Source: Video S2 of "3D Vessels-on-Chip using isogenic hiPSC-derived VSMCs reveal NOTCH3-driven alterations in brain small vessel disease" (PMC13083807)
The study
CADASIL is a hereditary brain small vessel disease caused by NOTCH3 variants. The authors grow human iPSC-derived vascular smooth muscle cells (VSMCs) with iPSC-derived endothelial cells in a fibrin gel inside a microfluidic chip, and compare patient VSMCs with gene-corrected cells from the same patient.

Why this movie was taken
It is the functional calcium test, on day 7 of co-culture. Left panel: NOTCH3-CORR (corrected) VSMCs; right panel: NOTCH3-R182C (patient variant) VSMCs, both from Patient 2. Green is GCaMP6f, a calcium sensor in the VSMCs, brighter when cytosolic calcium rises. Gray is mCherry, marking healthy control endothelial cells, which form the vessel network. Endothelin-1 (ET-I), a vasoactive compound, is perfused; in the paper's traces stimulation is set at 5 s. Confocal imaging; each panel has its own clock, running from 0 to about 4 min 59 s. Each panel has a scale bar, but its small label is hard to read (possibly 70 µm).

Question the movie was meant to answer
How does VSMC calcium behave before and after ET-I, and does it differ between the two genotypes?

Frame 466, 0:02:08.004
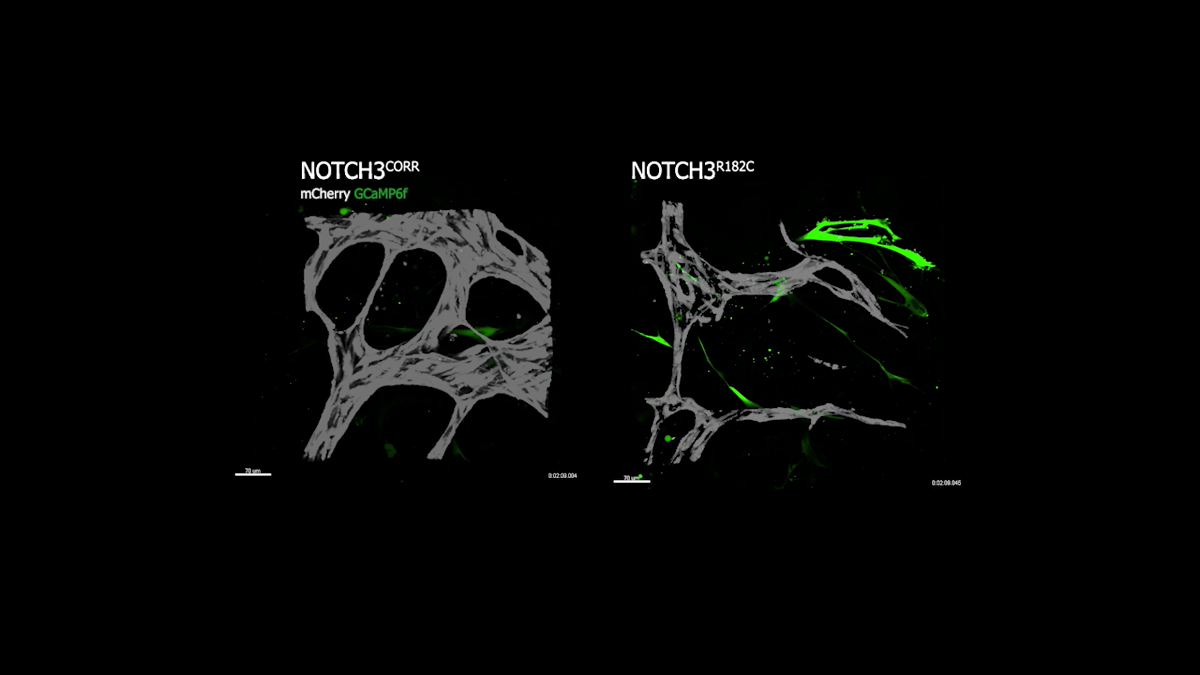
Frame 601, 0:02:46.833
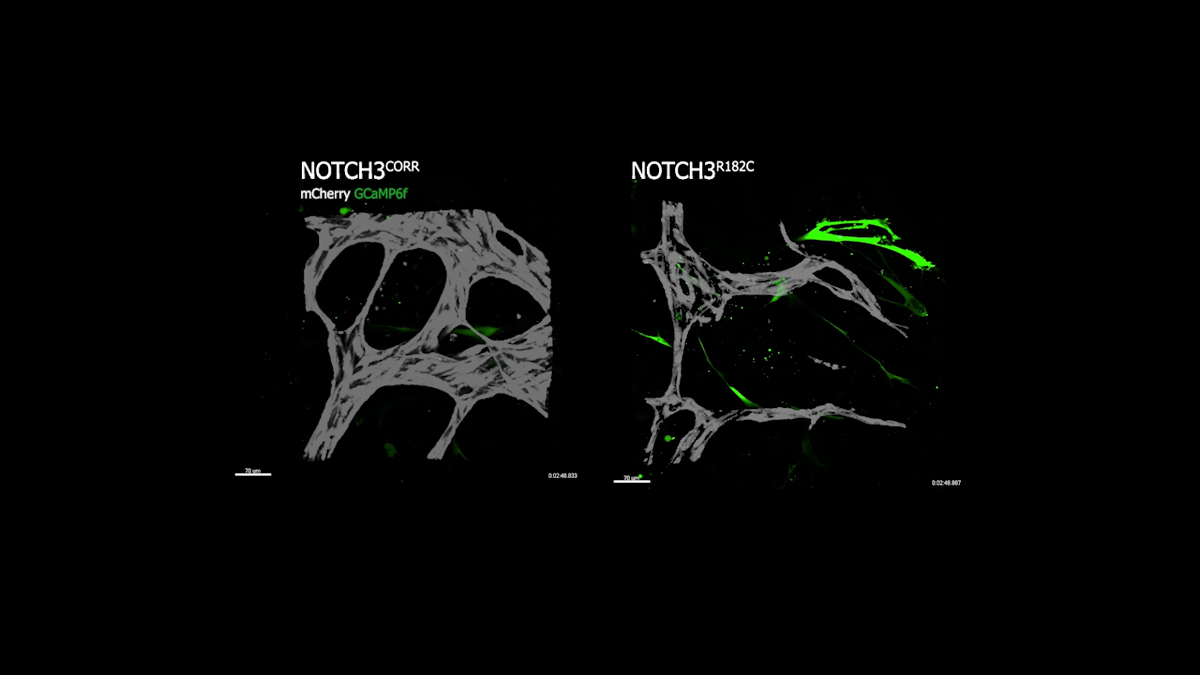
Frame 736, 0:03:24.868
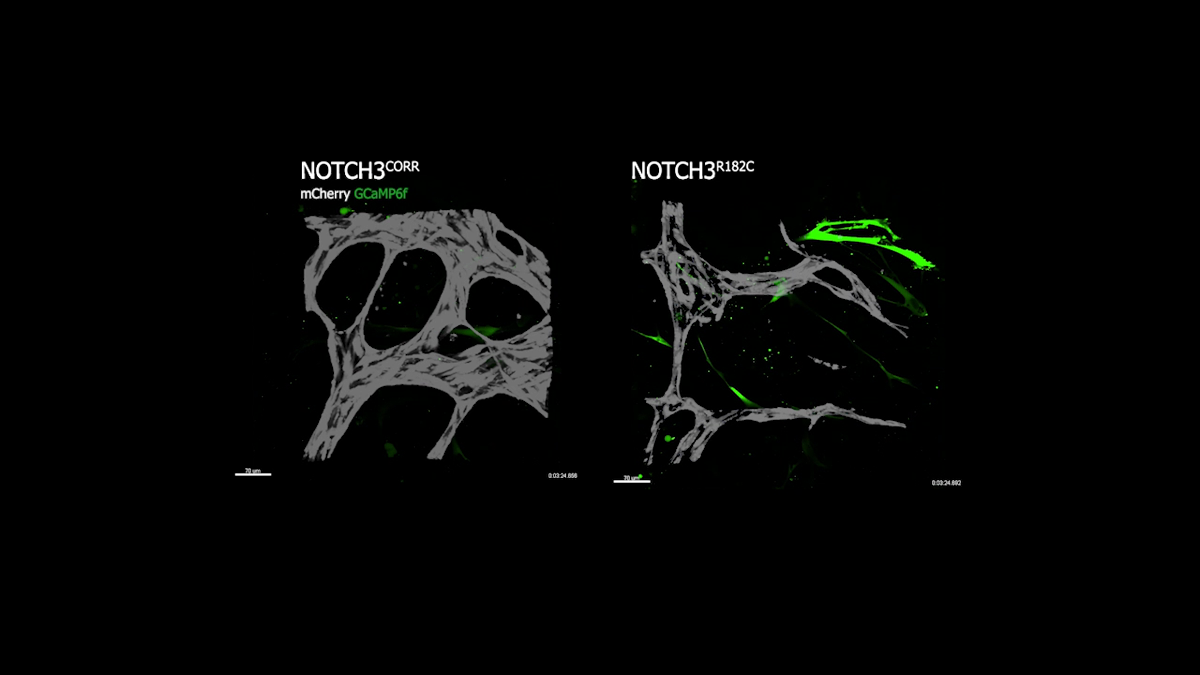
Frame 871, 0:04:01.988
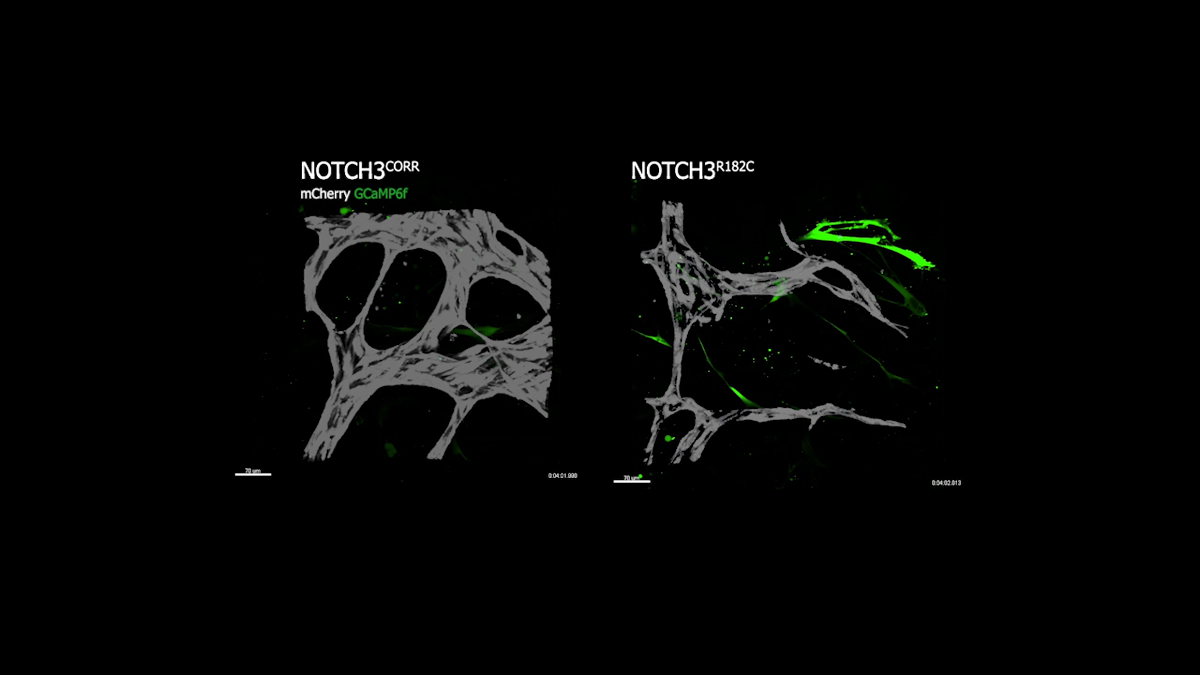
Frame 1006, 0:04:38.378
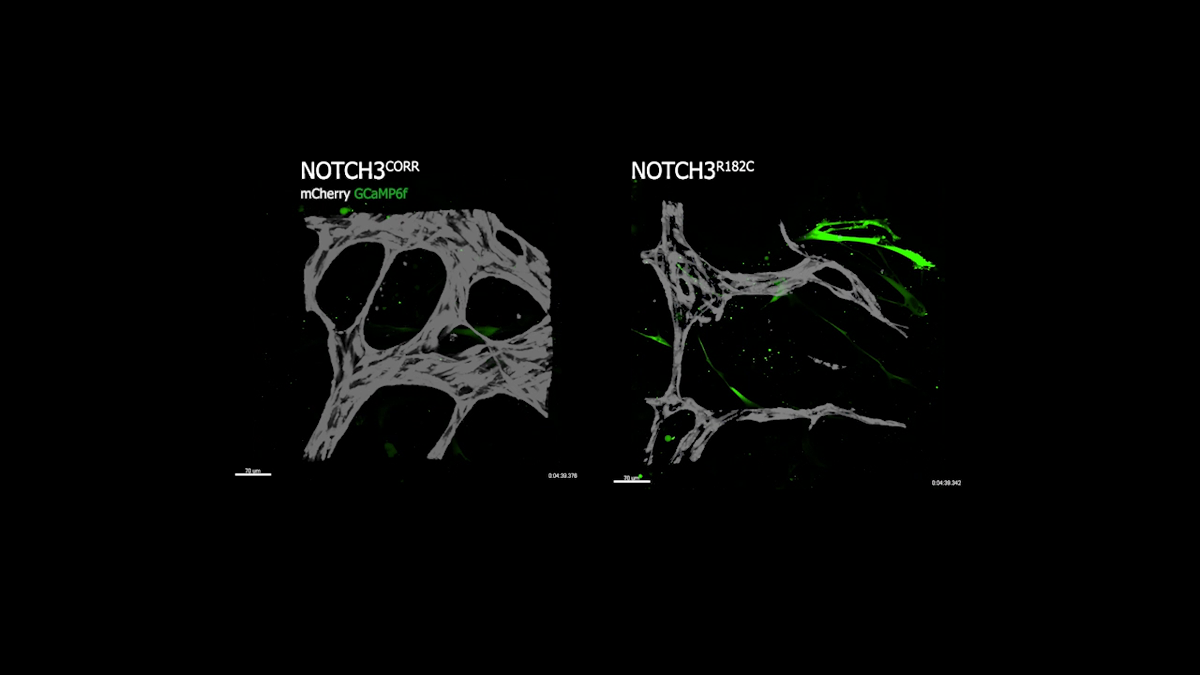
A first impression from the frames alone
Corrected VSMCs go on giving brief transients while R182C VSMCs settle to steady levels without refiring. Seen: three corrected sites fire transients lasting about 15-25 s between about 149 s and the end. R182C cells show no clear new rise after about 113 s and only drift down. Inference: R182C cells may be in a plateau mode (entry balancing export, poorly refilled stores or desensitised receptors), while corrected cells keep a releasable store. A single-peak amplitude measure would miss this difference in mode. It rests on one field per genotype, without a vehicle control or a long baseline.

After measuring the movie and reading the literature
Corrected cells flash late; patient cells fade slowly
In this one pair of recordings, 3 of 10 gene-corrected muscle-cell sites gave clear short calcium flashes minutes after endothelin while 0 of 10-11 patient-cell sites did, but over the whole recording similar numbers in both refired and the paper plots secondary peaks in both cell types.

What cannot be tested comes first: there is one field per genotype, no vehicle panel, almost no baseline and no store measurement. Neither a genotype effect on event rate nor any mechanism can be settled from this movie. The only other movie is structural.

Smooth muscle cells answering endothelin-1 make a first large calcium rise and may then fire again or decay. The first reader saw corrected cells firing late and R182C cells settling without refiring, and inferred a plateau mode.

Seen in the corrected field: 3 of 10 responding sites fire two clear transients each after two minutes (185 and 290 s; 154 and 223 s; 189 and 258 s), at roughly 0.3-0.8 of their main response and 8-13 s wide at half height; a fourth is weak. They light in place in cell shape, and debris does not move.

Seen in the patient field: 0 of 10-11 sites refire comparably after 112 s. The five isolated candidates are specks, four of them drifting. Corrected-cell waveforms added at 15% of a site's response, with each pixel clipped, are recovered in 83-100% of trials at the 12 regions tested, so most of this silence is real. But 'steady levels' is mostly wrong: these cells decay slowly, most to 0-0.36 of their rise by 275 s.

The contrast narrows when the whole recording is counted. Three or four R182C sites refired earlier, with longer second rises, so 3 of 10 corrected and 3 of 10 (or 4 of 11) patient sites refire at some time, p = 1.0. Late only, p is 0.09-0.21, or 0.035-0.087 with the weak fourth site; that most lenient value goes against my reading, but sites on one chip are not replicates.

The source paper already analyses this phase. It calls it secondary peaks, reports higher R182C fluorescence at 300 s and longer, slower-rising secondary peaks, and plots them for both genotypes; in the DAPT experiment the duration difference is not significant. Its corrected durations, about 13 s, agree with those measured here. Halaidych 2019, from the same group, described single main peaks and recurrent secondary peaks after endothelin.

I read the contrast as ordinary variation sampled in single fields, on top of the reported slower patient response (about 70%). What is left as new is a possible lower late refiring fraction in R182C (about 12%), resting on three corrected cells. The store and desensitisation reading is untested, and the early R182C refiring and continuing decay speak against it.

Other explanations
1) True effect on late event rate (fewer late, longer secondary peaks in R182C). For: 3-4 of 10 v 0 of 10-11 late, sensitivity good. Against: whole-movie refiring equal; one chip each; the paper plots secondary peaks in both and no rate per cell. About 12%.
2) Plateau from poorly refilled stores or desensitised receptors. Against: most R182C sites fall to 0-0.36 of their rise by 275 s, and 3-4 refired within 2 min, so could release again. Not tested: no caffeine, thapsigargin or entry data; cannot be run on this movie. About 5%.
3) Display clipping hides R182C events. 37-45% of R1 pixels are at maximum at 166 s, but pixel-clipped added events were still found in 100% of trials. Largely excluded for events of 15% or more.
4) Late CORR events spontaneous or driven by flow, not endothelin. Baseline only about 5-10 s, no vehicle panel: not testable here. The 2021 paper reports no release with medium-only perfusion in pre-stimulated cells, but higher sensor signal after medium refreshment. About 10%.
5) Moving debris: excluded for C1, C2, C6, which light in place in cell shape; explains R182C candidates R7, R14, R15, R16.

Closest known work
Nearest: PMC6449838 (Halaidych 2019, passages opened), same group: endothelin-1 gives a single main peak in some cells and recurrent secondary peaks in others, varying with differentiation protocol and cell source. Same kind of event as the six CORR transients; differs in 2D culture, no CADASIL. Left as new: only a possible difference in late refiring fraction by NOTCH3 genotype, resting on 3 cells.
PMC13083807 (source, opened): same movie and cells; longer SPs and higher 300 s level in R182C, no event rate.
PMC8452600 (Vila Cuenca 2021, passages opened): same chip and sensor, endothelin against medium; no CADASIL.
PMC3567057 (passages opened): endothelin-evoked store depletion waves in rat smooth muscle, with background on repetitive asynchronous waves; no NOTCH3.
PMC8294852 (passages opened): endothelin and U46619 calcium responses in mouse brain mural cells.
PMC13048245 (passages opened): CADASIL iPSC smooth muscle contraction defects; no calcium event rates in passages read.
PMC13548857 (passages opened): R182C mouse; no smooth muscle calcium in passages read.

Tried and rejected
Blind 6x6-pixel search: 25 late hits in CORR, 34 in R182C. This raw count goes against the finding, but the R182C hits are scattered specks or small fluctuations on bright cells, while most CORR hits cluster on four cell-shaped sites, so it was not used as an event count. R7, R10, R14, R15, R16 as R182C refiring: rejected on viewing. Registration of the mCherry layer for drift: uninformative, exactly zero. Mean-trace clipping test: replaced by a pixel-level one. Round objects C9, C11, R13 were left out of responder counts; C11 has small bumps at 147 and 277 s and C10 a small one near 146 s. Site boundaries were drawn by hand, not blind to genotype.

